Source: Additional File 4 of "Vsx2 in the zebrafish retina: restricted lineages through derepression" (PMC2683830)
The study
The authors use fluorescent reporter lines and live imaging in zebrafish embryos to follow retinal progenitor cells, and ask how Vsx2 relates to the cell types they form.

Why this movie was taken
To follow individual progenitors and their descendants. Donor Tg(vsx2:GFP) embryos were injected with H2B:RFP RNA, and their cells were transplanted into unlabelled wild-type hosts, so only transplanted cells should carry the labels. Green ("Vsx2") is cytoplasmic GFP driven by vsx2 regulatory regions; red ("H2B") is a histone marker of the nuclei of transplanted cells, whatever their type; overlap looks yellow or orange. Single panel, live confocal imaging, probably maximum projections of stacks about 40 µm thick. The text says imaging ran from 30 hours post-fertilization, every 8 min for 40 h; the printed clock runs from 0 to 37 h 28 min. The lens is labelled at the top of the first frame, with white guide lines. No scale bar is visible in the frames supplied.

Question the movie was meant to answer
How do vsx2 reporter signal, cell division and position in the retina change over time in the transplanted cells and their descendants?

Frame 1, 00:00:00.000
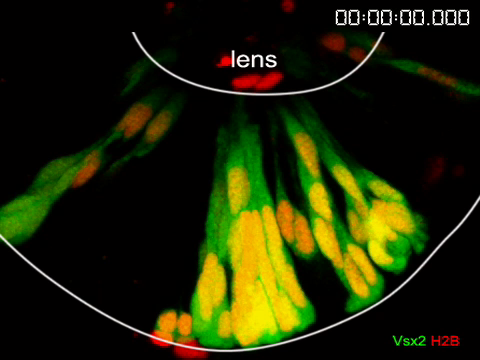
The zebrafish retina begins as a pseudostratified neuroepithelium: each progenitor is a thin cell spanning from the basal surface beside the lens to the apical surface at the outer curve. Its nucleus shuttles between the two during the cell cycle (interkinetic nuclear migration) and divides apically. From other work, neurons leave the cycle in overlapping order, ganglion cells first, and settle into layers; Vsx2 is typical of progenitors and later persists in some bipolar cells and Müller glia. Here GFP reports vsx2 regulatory activity rather than Vsx2 protein, and because GFP is stable, its loss will lag behind promoter shutdown.

At about 30 hours the donor cells still look like progenitors. They form radial columns with processes reaching toward the lens, and their elongated nuclei sit at many depths, as expected of unsynchronized cycling cells. Nearly all these columns contain GFP, though at unequal levels, partly perhaps because of depth or overlap. The dark gaps are presumably filled by unlabelled host cells. H2B-only nuclei in the lens and at or beyond the apical border show that donor cells also joined other tissues, the latter possibly pigment epithelium. Small, rounded paired nuclei near that border could be recent sisters, but one frame cannot show division. No neuronal layers are evident among the labelled cells.

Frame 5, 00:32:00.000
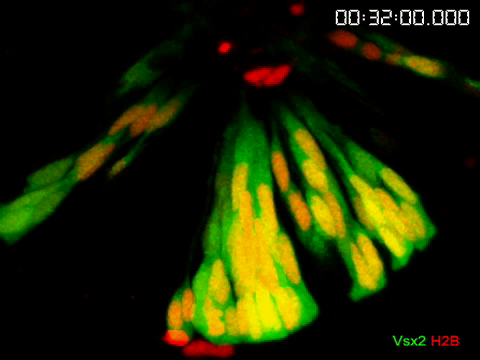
The progenitors are still cycling neuroepithelial cells, and their nuclei now visibly shift along the apical-basal axis while the cell bodies stay radial. The clearest case is the adjacent pair with relatively weak GFP beside the central column: both nuclei move stepwise toward the lens, the leading one faster, so they separate along the radius. Several nuclei in the central column also advance basally, while others remain packed at its apical end. Such unequal movement is hard to explain by tissue drift and fits interkinetic migration, probably driven by actomyosin or displacement by neighbours.

The small apical pair elongates and moves slightly inward, which strengthens, without proving, the idea that they are recent sisters. In the lateral cluster, a curved nucleus beside a rounded GFP-filled area gives way to elongated nuclei within 8 minutes; a cell leaving mitosis is possible, but overlap obscures its identity. No complete division can be followed. GFP persists throughout, with no convincing loss or layer formation.

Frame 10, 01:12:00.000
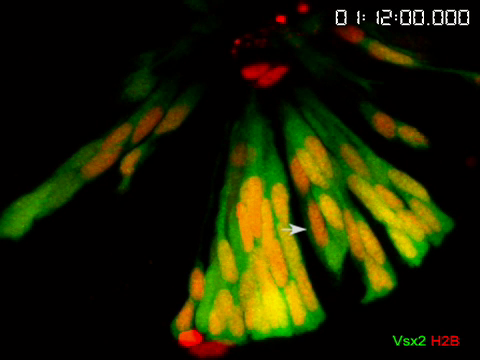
The progenitors keep cycling, and a strongly labelled cell at the apical end of the central column probably divides. Its H2B gathers into a bright compact mass by 00:40, is replaced by two bright bodies at 00:48, and smooths by 00:56, as expected of chromosome segregation and nuclear re-formation, although neighbours overlap it.

Elsewhere nuclear migration is intermittent. In the weak-GFP pair, basal advance has stalled. The trailing nucleus, which the authors now mark with an arrow, holds roughly its place within its column while the column itself shifts slightly away from the lens, so its small outward displacement need not be apical migration. Its weak GFP probably reflects lower vsx2 reporter activity, but its fate cannot yet be read.

The presumed sisters at the apical border change from side by side to tandem as one nucleus moves basally, consistent with basal return after division.

Near the lens, a compact, intensely H2B-positive body breaks into scattered small fragments over about 25 minutes, probably apoptosis, since mitosis should yield two intact chromatin masses. The weakly labelled pair appearing laterally probably entered the imaged volume. Layers are still absent.

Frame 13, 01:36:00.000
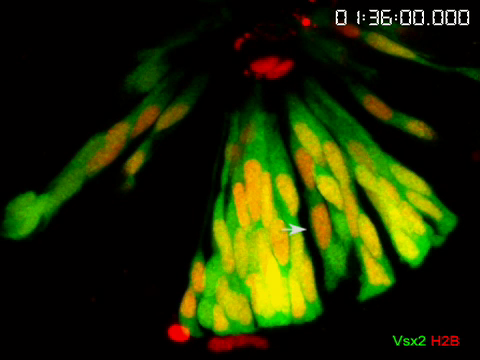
The progenitors are exchanging nuclear positions within their columns, with opposite movements in neighbouring cells. Beside the arrowed cell, a nucleus with stronger GFP that began level with it advances basally, and a slender nucleus next to that one follows. The arrowed nucleus holds its depth, then slips slightly apically in the last 8 minutes, so it separates further from its weak-GFP partner. This could be the start of pre-mitotic apical migration, but it could equally be displacement by the passing neighbours. The nucleus remains oval, with no condensation that would indicate mitosis.

In the central column, one nucleus makes most of its basal advance within a single 8-minute step, then pauses and looks shorter, which again fits intermittent migration. The trailing presumed sister at the apical border also moves basally, closing on the first.

The H2B-only nuclei outside the retina slide apart along its apical surface, and one looks more elongated. This would suit a spreading pigment-epithelial cell, although two overlapping nuclei are possible. GFP is retained, and no layers have formed.

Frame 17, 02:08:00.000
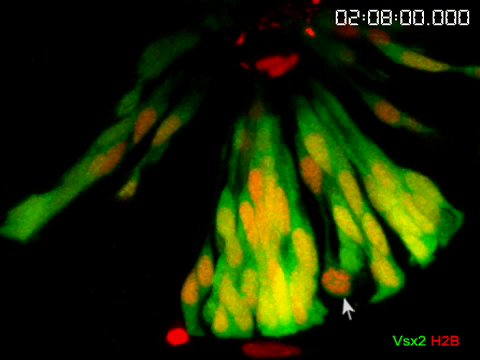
The arrowed weak-GFP progenitor has migrated apically and is entering mitosis, which settles the earlier ambiguity in favour of pre-mitotic migration. Its nucleus advances in every 8-minute step, then slows and rounds up near the apical border, with coarse, uneven H2B signal suggesting condensed chromosomes (probably prophase or prometaphase). Its partner barely moves, so tissue drift cannot explain this. In other zebrafish retina work, such persistent runs occur in G2 and depend on actomyosin; they bring the nucleus to the apical side for division.

The cell seems to keep a slender basal process as its body rounds, and such a process could later guide the daughters. Weak vsx2 reporter signal therefore does not mean this cell has left the cycle. The redder chromatin probably reflects condensed H2B rather than sudden GFP loss.

The strongly labelled neighbour that had moved basally now shifts apically, mostly in one step, but stays oval, so it may simply be displaced. No daughters have separated yet.

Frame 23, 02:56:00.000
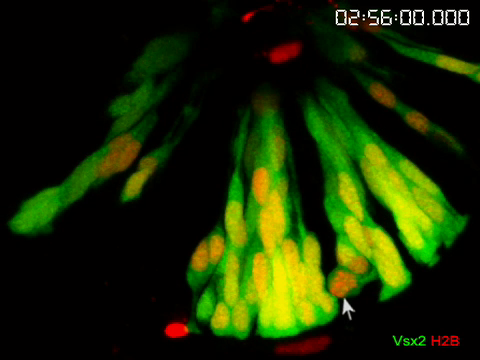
The arrowed weak-GFP progenitor has probably divided, and its partner has now followed it to the apical surface and appears to be entering mitosis itself. In the first cell, coarse rounded chromatin gives way by 02:24 to two smaller H2B bodies side by side along the apical border. This suggests daughters separating in the plane of the epithelium, although one body already lies beside a neighbour's nucleus at 02:16, so their kinship is not certain.

Meanwhile the partner's nucleus tapers toward its thin apical process and moves slowly, then faster between 02:32 and 02:40, overlapping the probable daughters. By 02:56 a round cell with clumped chromatin occupies the arrowed site; it is most likely the partner, but the overlap prevents unbroken tracking. Mitoses less than an hour apart would fit two related, loosely synchronized progenitors.

Strong-GFP progenitors are dividing too. At the apical corner of the central column a cell rounds up at 02:40, and by 02:48 a bright, plate-like H2B body lies there, probably condensed chromosomes.

The presumed sisters beside the central column continue basally, and the trailing one nearly catches up. GFP persists, and no layers have formed.

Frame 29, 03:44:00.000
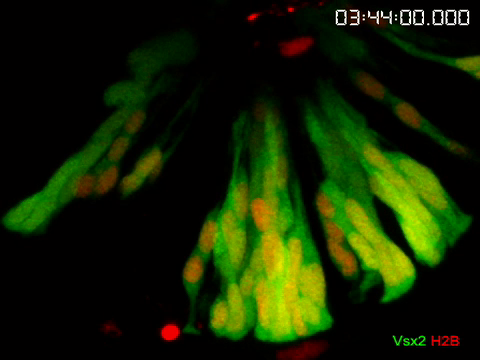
The round weak-GFP progenitor, probably the partner, now completes chromosome segregation, the best-resolved division so far. Its clumped chromatin becomes two compact, flattened masses by 03:04. They separate obliquely, closer to the apical-basal axis than to the apical border, though projection can distort this angle. By 03:12 the masses have left that site and their H2B signal smooths, consistent with nuclear re-formation. At least three weak-GFP nuclei then line up radially, probably descendants of both progenitors, but overlap prevents assigning sisters. All keep weak GFP, as expected from inherited cytoplasm and continued low reporter activity; fate is still unreadable.

Also at 03:04, two compact, bright H2B bodies lie side by side at the strong-GFP apical end of the central column and are gone 8 minutes later, probably sister chromosome sets separating along the epithelial plane.

The presumed sisters beside the central column now part, one advancing basally while the other slips apically, so their earlier convergence was temporary. In the lateral cluster, overlapping nuclei spread into a radial file of four without a visible division. An H2B-rich nucleus in the central column moves apically, mostly after 03:28, perhaps towards mitosis. No layers have formed.

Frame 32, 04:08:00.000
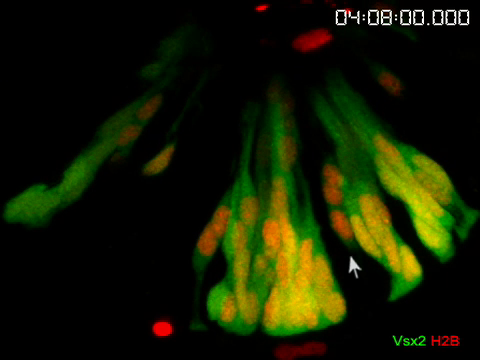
The weak-GFP descendants are making their post-mitotic return toward the lens, moving basally as a loose group while the neighbouring columns drift much less. The authors' arrow now marks the apical end of this group. At least three nuclei are visible at 04:08, with smooth oval outlines that indicate interphase. Basal return follows division in progenitors and newborn ganglion cells alike, so fate remains open.

The presumed sisters beside the central column also advance basally, the trailing one faster, reversing its earlier apical slip. It probably still holds the slender process that ends in a foot at the apical border, so that cell has not detached. Meanwhile the H2B-rich nucleus in the central column continues apically in small, steady steps but stays uncondensed, consistent with approach to mitosis.

Lateral nuclei and a whole strand vanish in one step, most likely because the imaged volume shifted, not because cells died. The general fall in GFP relative to H2B spans columns, so it is weak evidence for reporter shutdown.

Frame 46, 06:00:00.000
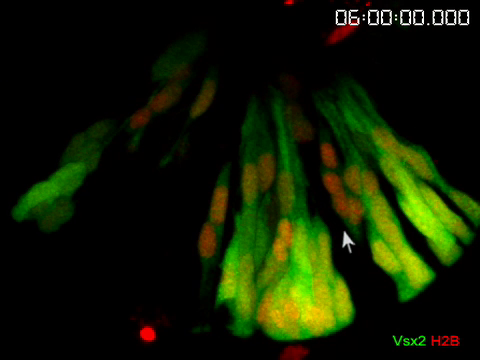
The progenitors are still dividing apically, and strong-GFP cells do so repeatedly. At 04:24 a cell bulges from the apical edge of the central column with two flat, parallel chromatin plates separating along the epithelial plane, a clear late mitosis; by 04:48 its daughters have blended into the column. Another cell bulges at the same edge with bright compact H2B at 05:04–05:12, and two bright bodies stand apart along the apical border at 05:44, so further divisions are likely. Two small H2B-rich nuclei also emerge by 05:04 and move basally, probably daughters of the H2B-rich nucleus, though its mitosis is hidden.

The arrowed weak-GFP group now resolves into four interphase nuclei, the number expected from two dividing progenitors. The fourth becomes distinct without a new mitosis, so it was probably masked. They have edged basally, one leading, and remain weak in GFP; fate is still open.

Nuclei in the adjacent column and the lone lateral cell also advance basally, the latter partly through tissue drift. The presumed sisters part, then partly close up; the trailing cell's apical process fades, so detachment is possible but unproven. No layers have formed.

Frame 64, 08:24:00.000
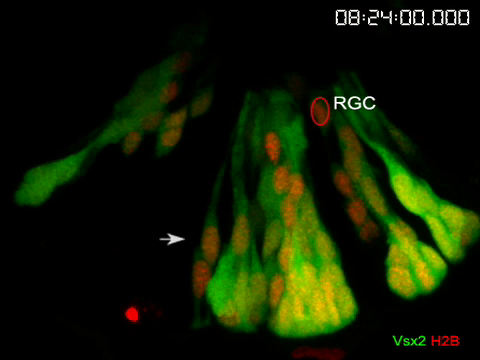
The weak-GFP lineage now sends its leading descendant into the basal layer, where the authors circle it as a retinal ganglion cell (RGC). This cell lingers, then advances mainly after 07:12, settling near the lens while its three relatives stay deeper and one trails apically. One lineage is thus separating by position. RGC fate fits its basal arrival and very weak GFP, but there is no RGC marker here, and its GFP was weak before division.

Neighbouring progenitors divide while this happens. Two bright, round H2B bodies appear at the central column's apical border at 07:04. In the adjacent strong-GFP column two cells round up by 07:36, and compact chromatin bodies stand apart at its apical corners at 07:44, so at least one cell has divided. Two small H2B-rich bodies at the apical end of the column flanking the central one at 08:16 suggest another. The lone lateral nucleus moves apically and disappears, then a small pair appears nearby by 08:00, perhaps its daughters.

The presumed sisters, now arrowed, move apically, partly return, then go apically again after 08:00, possibly before mitosis. The trailing cell's apical foot is clear again, so its earlier fading was not detachment.

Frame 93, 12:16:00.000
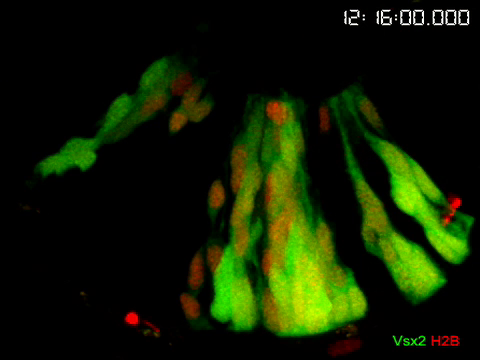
The presumed sisters complete their apical migration and both probably divide, so this lineage now appears to hold four cells. By 08:56–09:04 two rounded cells with coarse H2B sit side by side at the apical border. At 09:12 two narrow H2B bodies replace the one beside the arrowed cell, probably separating chromosomes; the arrowed cell's own segregation is not seen. Smooth, oval nuclei then move back toward the lens, and four can be counted by 12:16, spread along the radius, with the leading one advancing mainly after 10:56. All retain weak GFP.

Strong-GFP progenitors also continue to divide. The adjacent column shows a cluster of compact apical nuclei at 08:32, and a very bright cell in the flanking column carries a condensing nucleus to the apical border at 10:40–10:56.

The circled RGC holds its basal position, now slender and with little visible GFP. Its three relatives disappear one by one by 10:24 without fragmenting, so they more likely left the imaged volume than died. A central H2B-rich nucleus reaches the basal edge by 10:24 and stays, as a second newborn RGC might. A bright, broken H2B body appears beside the lateral column at 12:08, possibly a dying cell.

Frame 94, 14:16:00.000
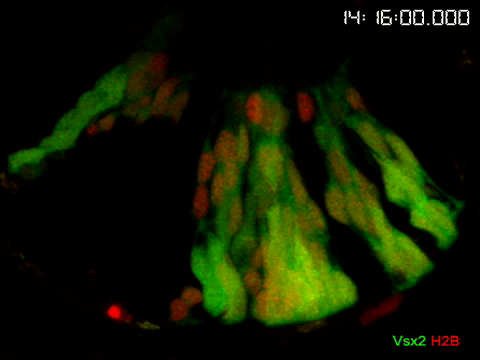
Position and vsx2 reporter level are starting to sort together, a possible first hint of layering. In the column flanking the central one toward the RGC, at least four oval, weak-GFP nuclei now occupy mid-depth, where one or two were distinct before, while the apical end stays strongly GFP-positive. The near side of the central column shows a similar gradient. Dimming of an inherited, stable GFP after promoter shutdown could explain this, but GFP is lower overall, so a real decline in individual cells is unproven.

The presumed sisters' four descendants now form two pairs, one farther toward the lens and one rounded at the apical border. This probably reflects diverging positions within one lineage, although identities are not continuous across the gap. The apical pair may be nearing division or settling there; neither nucleus is visibly condensed.

The circled RGC stays basal, with no obvious GFP. The bright, fragmented H2B body beside the lateral column has disappeared, consistent with clearance of a dead cell or its exit from the volume.

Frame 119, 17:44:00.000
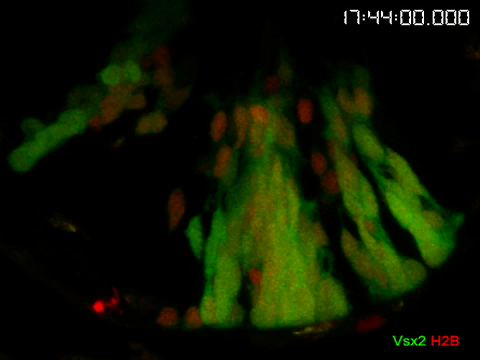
The presumed sisters' four descendants now part across the retina's layers, and the authors assign each a fate. The apical pair separates sideways and stays in the outer layer (ONL) for over three hours without condensing, which favours settling over the approaching division suggested earlier; at 15:36–15:44 the authors circle both as photoreceptors (Ph). One of the mid-depth pair advances basally, mainly between 14:48 and 15:28, into the ganglion layer (GNL), and its partner stays in the prospective inner nuclear layer (INL), later drifting slightly apically. At 16:32 they are circled as a ganglion cell (Rgc) and an amacrine cell (Am). These labels agree with position, but no fate marker is imaged, and lineage across the recording gap is uncertain.

All four keep weak GFP, so low vsx2 reporter activity accompanies several prospective fates. Strong GFP persists from the INL to the apical border, where progenitors remain: in the neighbouring column an apical cell bulges at 15:28 and small H2B bodies separate by 15:36–15:44, a probable division, and small apical nuclei around 16:40 suggest another. The circled RGC stays basal, and two other weak-GFP nuclei appear deeper beside it, either migrating in or re-entering the volume.

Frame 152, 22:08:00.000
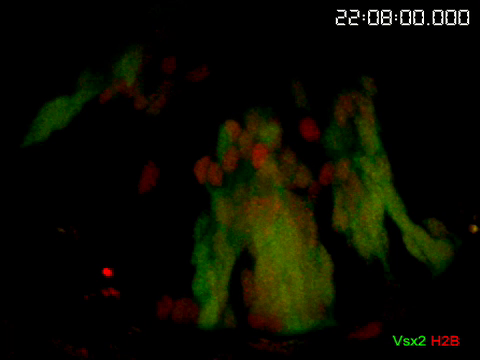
The retina is separating into layers, with ganglion cells setting themselves apart from the inner nuclear layer. At the central column's basal end, rounded weak-GFP nuclei gather into a cap. Beneath it, a nucleus-poor zone with dim GFP becomes clearer from about 18:32, and a similar patch forms in the neighbouring column. This is probably the nascent inner plexiform layer, where neurites displace cell bodies, although no synaptic marker confirms it.

Deeper than the circled RGC, a third weak-GFP nucleus joins the existing two by 18:32, and the group closes up by 19:12. Their place at the prospective inner edge of the INL would suit amacrine cells.

At the apical border, H2B-dominant nuclei emerge along the central column while its middle keeps strong GFP. This suggests reporter decline in photoreceptor precursors. The neighbouring column's broad apical end narrows and recedes, either from GFP loss or because cells leave the imaged volume. No division is clear, and overall dimming, strongest late, limits intensity comparisons.

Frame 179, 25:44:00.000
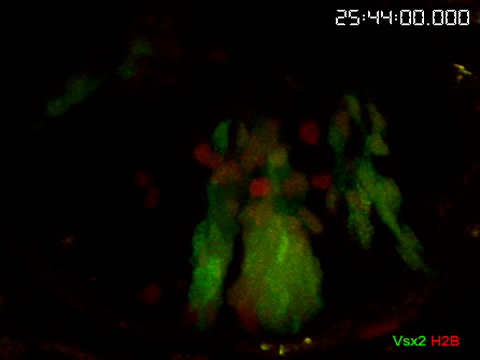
A cell in the prospective INL divides away from the apical surface while ganglion-side and inner-layer cells are still rearranging. The lone weak-GFP nucleus that the authors labelled amacrine becomes compact by 23:52, bilobed at 24:24, and two equal bodies at 24:32, each about half the previous area, with total H2B conserved. That fits one nucleus splitting better than a second one entering view. In other zebrafish retina work, horizontal cells migrate down among the amacrine cells and then divide within the INL [PMC4529032], so this may be a horizontal cell rather than an amacrine cell; no marker decides. The daughters later lie along the radius and dim.

The brightest H2B nucleus in the central column's basal cap moves apically, mainly between 22:48 and 25:12, while the isolated H2B-dominant nucleus nearby barely moves. It may be an amacrine cell settling. Nuclei now occupy the dim zone I called nascent inner plexiform layer, so that assignment was premature.

The lateral column opens into separate spindle-shaped cells, and H2B-dominant nuclei widen the central column's apical end, consistent with photoreceptor precursors. Strong mid-column GFP fits progenitors or emerging bipolar cells or Müller glia; its late brightening coincides with higher background, so reporter activation is unproven.

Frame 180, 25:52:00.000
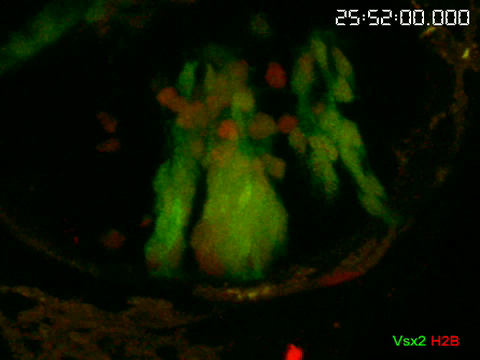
The retina keeps its cell arrangement over these 8 minutes. Ganglion-side nuclei, inner-layer nuclei and strong-GFP columns all shift together by about the same amount, so the eye moved or was recentred, and no cohort migrated. The possible daughter pair at inner depth changes orientation slightly and stays smooth, but such a small change cannot separate cell movement from a tilted view.

Detection also seems to have changed, since background tissue brightens along with the cells. Several nuclei that looked H2B-dominant, including the brightest one near the ganglion cells, now show a weak GFP component. Part of the reporter "decline" I described in ganglion-side and apical cells was therefore probably a detection limit, and reactivation of vsx2 is unlikely in one step.

A flattened H2B-rich nucleus now lies within a newly visible thin layer hugging the apical surface, which strengthens its pigment-epithelial identity.

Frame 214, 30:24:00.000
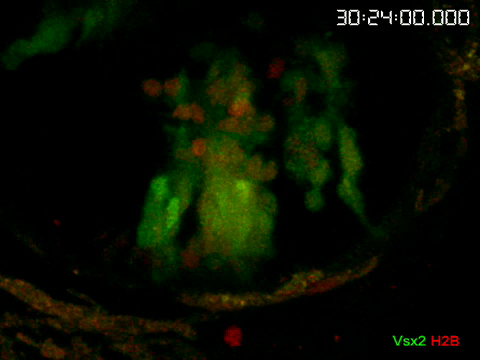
Strong vsx2 reporter activity is now confined mainly to the inner nuclear layer, as the remaining progenitor domain gives way to differentiated cells. In the column beside the central one, the strong-GFP part condenses into a compact group by 28:08. The authors arrow a cell there, then outline two as bipolar or Müller (Bp/Mu); by 30:24 bright elongated bodies stand out. Depth and retained GFP fit either type. A non-apical division is possible, but diluted H2B shows no chromosome separation.

Apical to both columns, GFP thins around H2B-dominant nuclei, consistent with photoreceptors, although signal is fading generally. Basally, a GFP-containing, nucleus-poor cleft reopens after 28:08, making a nascent inner plexiform layer more plausible again. The brightest H2B nucleus moves to its ganglion side, mainly after 28:56. This does not rule out an amacrine cell: in other zebrafish work, displaced amacrine cells migrate through the forming plexiform layer into the ganglion layer, and late ganglion cells also pass amacrine cells basally [PMC4529032]. Another H2B-rich nucleus stays on the inner nuclear side, as a conventional amacrine cell would. The probable daughter pair at inner depth fades from view, so its fate cannot be followed.

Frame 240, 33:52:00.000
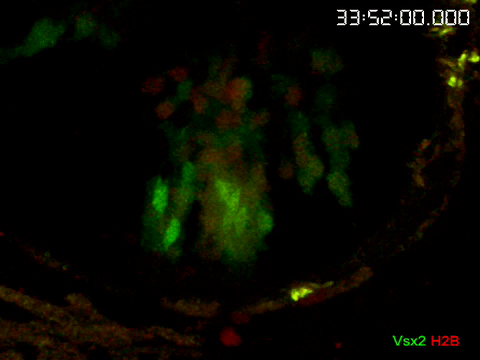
Vsx2 reporter signal is now resolving into individual cells within the inner nuclear layer. In the Bp/Mu group, the two brightest bodies become compact ovals and part slightly along the radius, mostly as the more apical one advances. In the central column, several bright cells emerge at mid-depth from about 31:36, and another stands out at its edge by 33:52. Because neighbours at the same depth dim, global signal loss alone cannot explain this contrast. Selective vsx2 retention in bipolar or Müller cells probably contributes, though bodies entering focus could also sharpen it.

A labelled cell probably dies beside the lateral spindle cells: small round bodies, some containing both GFP and H2B, appear at 32:24, change arrangement by 32:40 and are gone 8 minutes later, like apoptotic fragments being cleared. The neighbouring spindle cell survives, and its faint apical process still points to the outer border at 32:56 and 33:36, so its fading between these times is not detachment.

The GFP-containing, nucleus-poor band persists below the ganglion cells, strengthening its identity as nascent inner plexiform layer. Apical H2B nuclei fade, leaving photoreceptor fate unreadable. Outside the retina, a dim second H2B nucleus emerges beside the pigment layer while its brighter neighbour stays whole, so division is unlikely.

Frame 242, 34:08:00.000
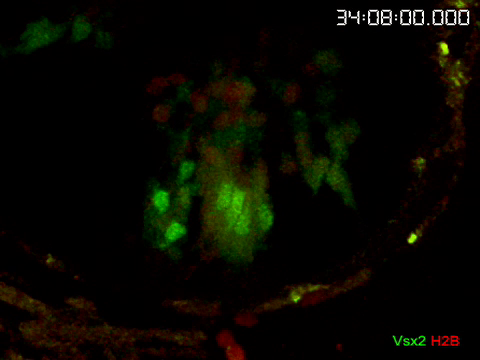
The retina is now layered enough to sort vsx2 reporter by layer. By the outlines the authors draw during this interval, H2B-dominant nuclei lie in the ganglion layer, strong GFP lies in the outer part of the INL, and the ONL holds almost no detectable donor signal. The GNL-INL border runs along the GFP-containing, nucleus-poor band, supporting it as nascent inner plexiform layer.

The two bright Bp/Mu cells shorten and round up, while several bright bodies in the central column become distinct. Rounding could precede mitosis, as bipolar precursors can divide non-apically, but H2B shows no condensation; a slight tilt could also explain it.

The lateral spindle cells lean together, each with an apical taper.

Outside the retina, a much brighter H2B body comes to overlap the lower of the two donor nuclei already there, while both nuclei remain in place. It is more likely a passing donor cell than a daughter of that nucleus.

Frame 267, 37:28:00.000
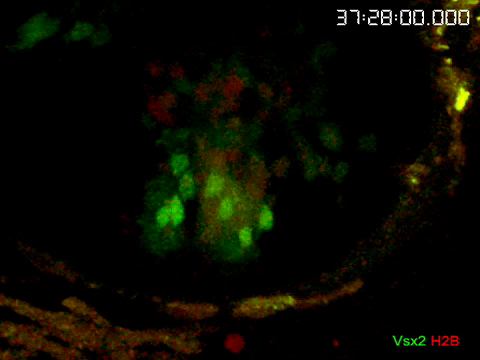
The strong vsx2 reporter cells are spacing out within the INL as individual cells, with no clear division among them. The two Bp/Mu cells that had rounded up elongate again by 34:40, then converge and overlap from about 35:52. They still look like two lobes at the end, so that rounding was not followed by visible mitosis. In the central column, tightly packed bright bodies separate into a radial series, mostly before 35:52, as one of them settles nearer the apical side. The brightest of these cells hold or gain GFP while the surrounding column and ganglion side change little or dim. That fits vsx2 reporter activity being maintained or raised in bipolar or Müller cells, which cannot be told apart here, rather than simple dilution; movement into focus could still add to it.

The lateral spindle cells lose their apical tapers and end as dim, rounded bodies, perhaps retracting their processes, though fading or exit from the volume could look similar.

Outside the retina, the overlapping bright body has gone, while the two donor nuclei stay separate and intact until about 36:40, when the weaker one fades. No division took place there. Very bright, irregular H2B bodies appear briefly, probably migrating donor cells.

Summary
The retina begins as a neuroepithelium whose progenitors span its thickness, move their nuclei between the two surfaces and divide apically. At 00:00 nearly all labelled retinal columns contain vsx2-driven GFP, at unequal levels. A weak-GFP progenitor migrates apically and rounds up by 02:08; another, probably its partner, segregates chromosomes by 03:04. Their probable descendants return basally, and the authors circle one as a ganglion cell at 08:24. A second weak-GFP pair, presumed sisters, probably divides around 09:04–09:12. Of its four apparent descendants, the authors label two as photoreceptors (15:36–15:44), one as a ganglion cell and one as an amacrine cell (16:32). Strong-GFP cells divide apically again and again, probably at 00:48 and 03:04, clearly at 04:24 and 07:44, and probably until about 15:40.

Layering emerges gradually. A nucleus-poor, probably nascent inner plexiform layer appears from about 18:32, is obscured by 25:44, then reopens after 28:08. The nucleus labelled amacrine divides within the prospective inner nuclear layer at 24:24–24:32. From about 31:36 strong GFP resolves into individual inner nuclear layer cells, which persist to 37:28 as candidate bipolar or Müller cells. Falling signal hides much of the outer layer late on.

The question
The movie answers this partly. Progenitors with weak or strong GFP both divide apically (02:56–03:04; 04:24 and 07:44), so low reporter activity does not mean cycle exit. Weak-GFP descendants reach the ganglion, inner nuclear and outer layers (08:24, 15:36–17:44), and one such cell divides non-apically (24:24–24:32). Late strong GFP becomes concentrated in inner nuclear layer cells (30:24–37:28), the brightest of which hold or gain signal while their surroundings change little or dim. Reporter level therefore becomes associated with position, but low GFP did not predict one position.

Lineages are inferred across overlaps and gaps, and fates rest on position and author labels. Stable GFP, diluted H2B, overall dimming and the detection change at 25:52 prevent reliable timing of promoter shutdown. Vsx2 protein is not measured, and causation is untested.

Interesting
1. The weak-GFP nucleus labelled amacrine splits into two equal nuclei inside the prospective inner nuclear layer (24:24–24:32). Horizontal cells migrate among amacrine cells and then divide there in other zebrafish work [PMC4529032], so it may be a horizontal cell. Confidence is moderate to high in the division, low in the fate. Repeating the lineage with markers that separate horizontal from amacrine cells would decide.

2. The GFP-containing, nucleus-poor band appears, fills with nuclei and reopens (18:32, 25:44, after 28:08), and an H2B-rich nucleus moves to its ganglion side after 28:56. Displaced amacrine cells and late ganglion cells are known to make such crossings [PMC4529032]. Confidence is moderate that nuclei rearrange, but low that this cell crosses the layer, because projection can superimpose depths. Membrane-labelled amacrine and ganglion cells imaged in three dimensions would decide.

3. Late inner nuclear cells show sharply different GFP levels at similar depths, and the brightest hold or gain signal (31:36–37:28). They could be increasing vsx2 promoter activity, retaining stable GFP, or coming into focus. Confidence is moderate in the contrast, low to moderate in renewed activity. A destabilized or photoconvertible vsx2 reporter, followed by bipolar and Müller markers, would separate new synthesis from inheritance and identify the cells.

